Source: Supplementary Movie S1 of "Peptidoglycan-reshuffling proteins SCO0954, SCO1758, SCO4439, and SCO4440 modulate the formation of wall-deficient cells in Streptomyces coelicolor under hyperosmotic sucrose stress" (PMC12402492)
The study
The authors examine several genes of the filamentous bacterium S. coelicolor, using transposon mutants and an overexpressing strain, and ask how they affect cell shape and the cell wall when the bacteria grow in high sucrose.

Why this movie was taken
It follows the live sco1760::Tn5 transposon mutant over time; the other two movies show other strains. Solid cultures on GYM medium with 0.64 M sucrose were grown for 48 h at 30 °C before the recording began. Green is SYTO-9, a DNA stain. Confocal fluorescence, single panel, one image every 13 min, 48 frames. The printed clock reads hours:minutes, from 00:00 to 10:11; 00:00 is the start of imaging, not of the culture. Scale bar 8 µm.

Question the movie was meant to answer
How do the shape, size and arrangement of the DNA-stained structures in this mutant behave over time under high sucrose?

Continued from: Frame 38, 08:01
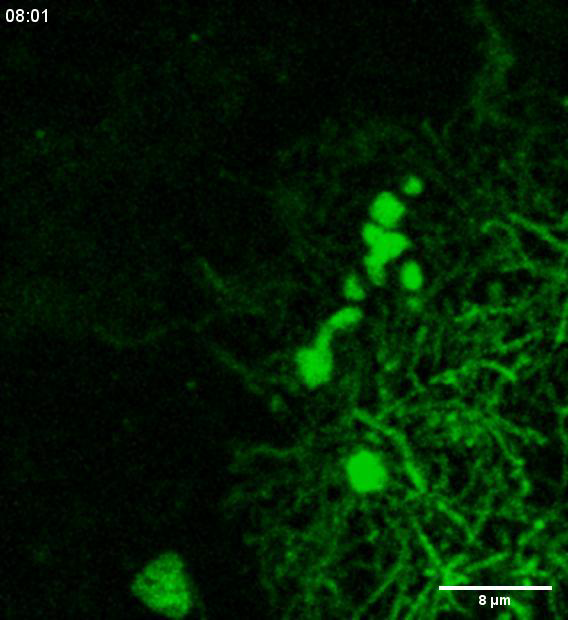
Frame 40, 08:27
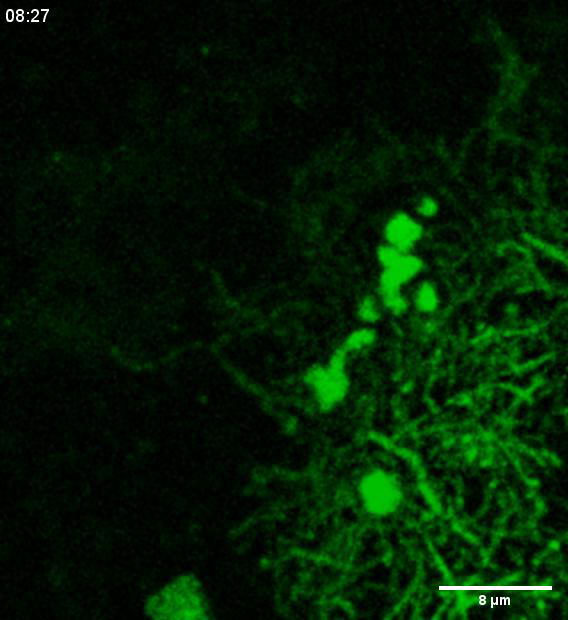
The dumbbell cell is now sending out a new protrusion from its swollen head. The corner facing away from the stalk is pointed by 08:14 and a blunt lobe by 08:27, widening the head from about 2.6 to 3.1 µm. SYTO-9 signal fills the lobe and still runs, thinly, through the stalk, so cytoplasm and DNA are probably shifting within one undivided, deformable cell. New growth at this spot is also possible.

The cluster's finger briefly narrows behind its tip at 08:14, leaving a beadlike end, but by 08:27 the neck is stained again and the tip hooks sideways. Its end is also brighter, consistent with DNA catching up or the tip moving into focus. The upper body enlarges and presses close again, the line between the two narrowing, as expected of neighbours shifting in and out of contact.

In the touching pair, the larger cell becomes pointed and the smaller one keeps fading, as it has since about 07:00. The isolated cell is leaving the field, so its later size cannot be followed. The ballooned cell stays compact, and the hyphae stay tubular.

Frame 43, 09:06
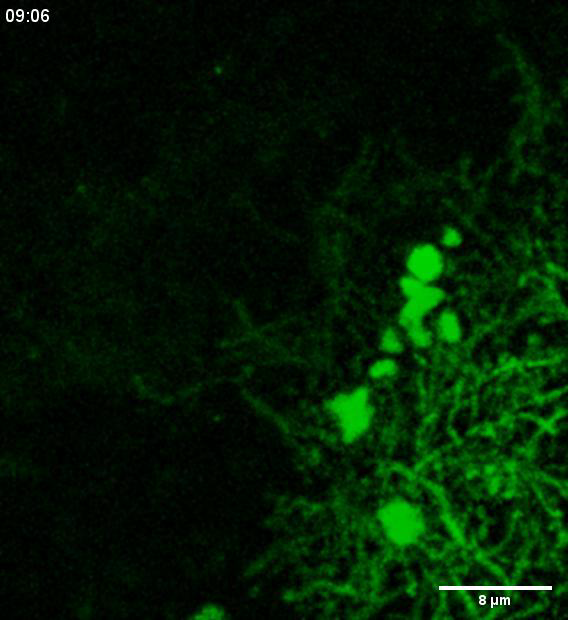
The dumbbell cell now appears to have split in two: its stalk, thinning for about an hour, is continuous at 08:27 but interrupted by 08:40, leaving the base as a separate SYTO-9-stained body about 1.9 by 1.2 µm. The gap, near 1 µm, persists through 09:06, so unlike the earlier beaded neck this is not a one-frame flicker. Both parts keep DNA. The head retains a stump facing the fragment, which broadens into a tapered corner as the angular head becomes three-pointed, suggesting stalk contents drew back both ways. A thin tube of poorly walled membrane can break without a septum, as in L-forms of other bacteria [PMC4244569]; that is possible here, but so is a DNA-free tether or out-of-plane link, since Listeria L-forms stay joined by thin membrane tubes [PMC5123018].

The cluster's upper body rounds into a smooth sphere about 2.4 µm across, larger than at 07:35, with a dark line between it and the lobed neighbour, as expected of two touching cells. The neighbour's hooked finger stays joined. In the touching pair the smaller cell has faded until it can no longer be told from the hyphae behind it, having lost its DNA signal or left the section. The ballooned cell remains compact, and hyphae stay tubular.

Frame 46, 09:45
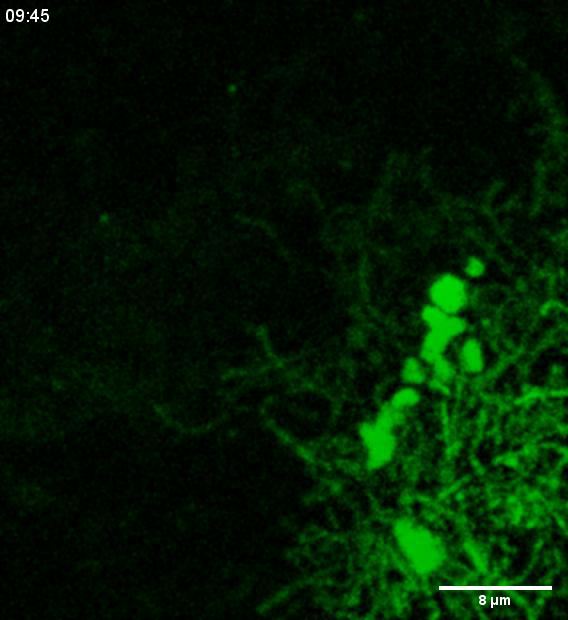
The dumbbell's head is now reaching back toward the fragment it appeared to have shed. Its tapered corner extends by 09:32, and by 09:45 an arm with weaker SYTO-9 signal meets the fragment. The opposite side lobe shrinks to a shoulder at that last step, so cytoplasm and DNA are probably moving from it into the arm. The arm follows the former stalk's line, so my reading of a completed split is less secure: a DNA-poor tether may have persisted and refilled. Renewed contact or fusion between two cells is also possible, and the stain cannot show whether their membranes are continuous.

The ballooned cell ends its long compact phase. One corner extends, mostly between 09:19 and 09:32, and by 09:45 the cell is roughly 4.5 by 2.6 µm. Its short axis narrows slightly, but its cross-section grows by about a fifth, the first clear increase since it formed. It is therefore reshaping and probably also enlarging, unless a tilted part has entered the section or hyphae behind it add to its outline.

The cluster's sphere stays round, while its neighbour's finger narrows near its end but remains continuous. Hyphae remain tubular.

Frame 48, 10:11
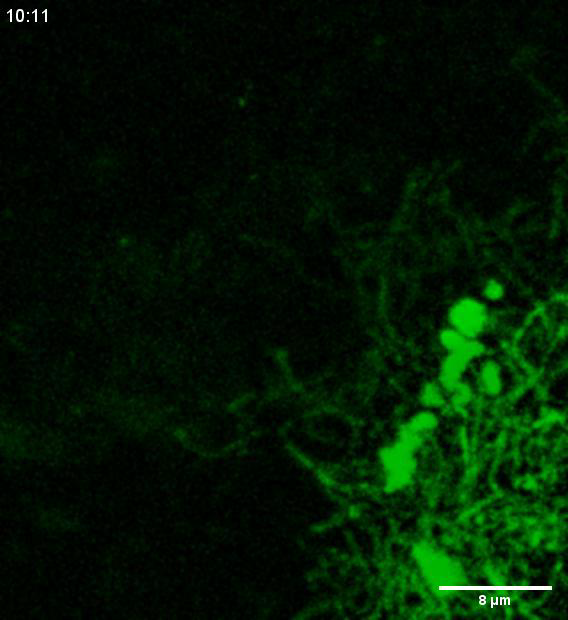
The dumbbell's head and its former fragment now hold their renewed contact. The arm between them stays filled with SYTO-9-stained material through 09:58 and 10:11, slightly broader and more even, while the whole structure stays near 6.3 µm long. Contents are therefore probably still being redistributed along it. My reading at 09:06 of a completed split is weaker still: a persistent DNA-poor tether fits well, although re-fusion or mere contact cannot be excluded.

In the cluster's lobed cell, a side lobe is set off by a shallow cleft at 09:58 and stands out by 10:11. It is still broadly joined, and dimming of the rest of the cell sharpens the contrast, so division is not shown. The finger curls but has not detached, and the sphere above stays round. The ballooned cell keeps its extended corner, with its far side now partly hidden.

The recording thus ends with rounded cells that reshape independently, some having also enlarged, beside hyphae that stay tubular. In the companion movie of the sco0954-overexpressing strain, isolated spheres stay round through about five hours, so such reshaping is not inevitable in high sucrose. There is no matched wild-type movie, and the insertion is reported to affect sco1758 [PMC13238533], so this cannot be attributed to sco1760.

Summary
*Streptomyces* hyphae are wall-bounded tubes carrying many chromosomes; sucrose lowers their turgor, and in some actinomycetes such stress releases round, wall-deficient cells [PMC6279842]. At 00:00 this field shows tangled, slender hyphae and no large spheres. Between 00:52 and 01:18 one strongly SYTO-9-stained hypha balloons at its bend into a body about 3 µm across, while its outer arm stays tubular. Between 01:05 and 01:31 a second body, the oval neighbour, appears at a site already in view and empty, by swelling or by rising into the section. Others drift in already formed. The ballooned cell rounds (02:10–02:36), forms lobes and elongates (02:49–04:07), shows a transient DNA-poor pocket (04:46–05:12), recompacts by 06:17 and extends again by 09:45. The oval neighbour grows two arms (06:43), becomes a dumbbell (07:09), loses visible continuity (08:40–09:19), then regains it (09:32–09:45). The isolated sphere about doubles its cross-section (03:28–08:01). No rounded cell visibly bursts, and none clearly divides. Hyphae stay tubular; one thin branch lengthens about 2 µm to reach the isolated sphere (04:59–05:51). A soft, poorly walled envelope probably explains the rounded cells, but wall and membrane were not imaged.

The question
The movie answers this partly. DNA-stained structures are of two kinds: slender hyphae that persist, and a few rounded bodies, mostly 1–4 µm across, that reshape out of step. Lobing can reverse (04:46–06:17), and arms form, thin, part and rejoin (06:43–10:11). Size also changes: the oval neighbour's section more than doubles between 01:31 and 09:45, and the cluster's grows too, whereas the ballooned cell holds steady until about 09:00. Growth or water uptake is likely, but a slow change of focal depth could contribute: a bright rod fades out between 03:54 and 05:25 as finer hyphae come into view. Wild type on this sucrose medium is reported not to make wall-deficient cells [PMC13238533], but this paper's set has no wild-type movie, and the insertion is reported to affect sco1758, which complements it [PMC13238533]. The behaviour cannot be assigned to sco1760.

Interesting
First, most large rounded cells here deform, whereas in wild type on a soya medium with the same sucrose only about 6% did so [PMC13238533], and isolated spheres in the companion sco0954-overexpression movie stay round. This mutant's cells may have softer envelopes or excess membrane. Confidence is low: few cells, one field. Test by scoring shape change per cell across strains with a membrane dye and a fluorescent D-amino acid.

Second, the ballooned cell's DNA-poor pocket opened toward the hypha before the cell recompacted (04:33–06:17). It may be an envelope fold rather than a vesicle. Confidence is moderate for the transient gap, low for its nature. Test with z-stacks, a membrane dye and a fluid-phase tracer.

Third, the dumbbell's connection thinned, vanished and returned along the same line (08:01–09:45). A DNA-poor tether seems likelier than re-fusion, with low to moderate confidence; Listeria L-forms stay joined by membrane tubes that pass cytoplasm [PMC5123018]. Test by photobleaching cytoplasmic GFP on one side, or by mixing differently labelled cells to detect fusion.

